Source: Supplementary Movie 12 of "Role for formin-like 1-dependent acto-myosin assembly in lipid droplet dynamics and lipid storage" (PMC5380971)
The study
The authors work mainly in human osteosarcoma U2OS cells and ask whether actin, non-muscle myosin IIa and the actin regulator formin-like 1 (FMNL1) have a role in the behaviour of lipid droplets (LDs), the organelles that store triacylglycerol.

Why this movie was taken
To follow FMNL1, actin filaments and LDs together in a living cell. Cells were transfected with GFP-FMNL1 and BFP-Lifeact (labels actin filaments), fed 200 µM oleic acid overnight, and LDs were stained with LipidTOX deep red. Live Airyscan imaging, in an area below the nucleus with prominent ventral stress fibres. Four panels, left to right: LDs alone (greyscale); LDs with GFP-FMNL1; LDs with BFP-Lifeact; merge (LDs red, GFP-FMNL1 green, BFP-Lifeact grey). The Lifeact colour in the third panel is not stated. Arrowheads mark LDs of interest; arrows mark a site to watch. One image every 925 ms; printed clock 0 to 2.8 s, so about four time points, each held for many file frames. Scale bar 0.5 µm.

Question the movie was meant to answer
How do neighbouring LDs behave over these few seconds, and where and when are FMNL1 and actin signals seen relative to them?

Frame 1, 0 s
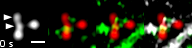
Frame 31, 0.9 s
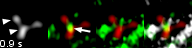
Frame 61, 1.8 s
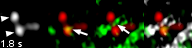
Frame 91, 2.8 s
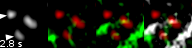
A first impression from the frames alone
An LD-sized actin loop at 1.8 s occupies the place where an LD lobe appears at 2.8 s. Seen: at 1.8 s Lifeact forms a loop with a dark centre, roughly the width of one LD, beside the dim inner lobe of the fourth LD. At 2.8 s the upper-inner half of the long body lies at about the loop's position. The loop is gone and a compact Lifeact spot sits on that half of the LD. The dense patch, stress fibre and small peripheral actin speckles stay roughly in place, so whole-field drift is unlikely. Inference: the loop may be an actin cage or corral. Either it surrounded an LD outside the focal plane that then came into view, or the lobe was drawn into it as it collapsed. The notes treat the loop only as part of the actin spanning the waist, and the background does not predict an actin compartment that receives an LD. Chance overlap, or filaments that look looped only after Airyscan processing, remain possible.

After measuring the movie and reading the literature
Brief actin loop where a fat droplet arrives
In one event, a small loop of actin with an empty centre appears for a single image, and about a second later part of a moving fat droplet covers that spot; the overlap is real, but whether the actin acted as a cage is untested and ordinary droplet movement through loose strands explains it at least as well.

What cannot be shown comes first: this is one event in one cell, two consecutive images in a single plane, and no available movie can test whether actin loops receive or hold lipid droplets (LDs).

What is seen is simple. The file contains four images. At 1.8 s Lifeact strands enclose a dark hole of 12 pixels, and at 2.8 s droplet signal covers all of it; landmarks move by about 0-2 pixels, and most trial shifts keep full coverage. The brightest actin on the droplet lies one pixel from the droplet's own peak.

The description needs narrowing. The hole is about 140 nm wide, near the resolution limit, against about 306 nm for the droplet's short axis. Its upper wall is faint, and it opens above a threshold of about 31 of 255. The loop existed in one image: at 0.9 s the same site was filled with bright actin.

The plainest explanation is droplet movement. The fourth droplet moved about 190 nm and its signal doubled, back to its starting value, as if it had returned to focus; this focus change is inferred. It lay over the actin rather than fitting inside: the newly covered ground was 31 pixels of wall and 12 of hole. Placements beside this droplet are fully covered about 9% of the time, so the overlap is uncommon but not striking for a site picked afterwards; the much smaller wide-field chance (under 1%) is not a fair comparison. Scrambled actin images hold such a hole about a third of the time.

Two things count against this reading: coverage is complete, and the actin spot sits on the droplet. They keep open a collar around a droplet just out of focus. A colour or timing offset, making the hole the droplet's own shadow, is also open, since the Methods passages give no channel order.

The other actin movies are silent. None of 4 and none of 557 droplet-free holes filled, but at the measured base rates only about 0.05 and 1 would be expected.

The paper prints these images in Fig. 5b but marks and plots the neighbouring pair. It already shows actin meshwork around droplets, and its Discussion mentions no loop or cage. Actin cages are known for damaged mitochondria, over hours. What is left as new is a single unmarked coincidence, cause untested. Fast z-stacks with simultaneous channels over many events would settle it.

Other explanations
1) Actin collar around an LD just out of focus, which then came into view: about 13%. For: full overlap, LD signal doubles, actin spot on the lobe; fixed-cell phalloidin mesh around LDs in Fig. 2b. Against: hole about 140 nm v LD about 306 nm, weak upper wall, bright actin at the site 0.9 s before, n = 1. 
2) Channel timing or colour offset, the hole being the LD's own shadow seen at a different moment or depth: about 14%. The live-imaging Methods passages give no channel order or colour registration. Not testable without raw data. 
3) The LD drawn into the loop as it collapsed: about 3%. For: order of the two images. Against: no intermediate image and no force readout. 
Whole-field drift: rejected.

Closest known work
Nearest opened: PMC5380971, the source (Discussion and figures read): same cells and movie; actin around LDs in fixed cells and transient actin between dissociating LDs. Left as new: an unmarked one-image loop whose hole is next covered by a neighbouring LD, n = 1, function unknown. 
PMC5932465 (opened, passages): F-actin cages around damaged mitochondria prevent refusion; shares the enclosure idea; differs in organelle, hours-long stable cages, and assembly around an organelle already there. 
PMC11076292 (opened, passages): FMNL1 is needed for the mitochondrial actin wave; F-actin clouds envelop metaphase mitochondria; same formin, different organelle. 
PMC5056443 and PMC11245118 (search results only, not opened): transient actin on mitochondria, endosomes, lysosomes. 
Seven searches found no paper describing an actin loop that precedes LD arrival; titles and abstracts only.

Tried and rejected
Drift: small, overlap survives most shifts. Arrow contamination: avoided with the merge's blue channel and arrow-free LD panel. Wide-field P of 0.004-0.006 rejected as post hoc; local 8-9% used instead. Movie 3 and 13 negatives first read as evidence against the cage; base rates show they are uninformative, so that use is withdrawn. Clock 0 hole as a counterexample withdrawn: it already held LD edge signal (43-52) and so was not LD-free. Spot centroid in a check wrong (mask included stress fibre), replaced by the peak within the body. Scan in a check truncated by output length, redone in a check. Best shift for the top speck unreliable. Phase-randomised fields spread stress-fibre contrast over the image and are only a rough guide.

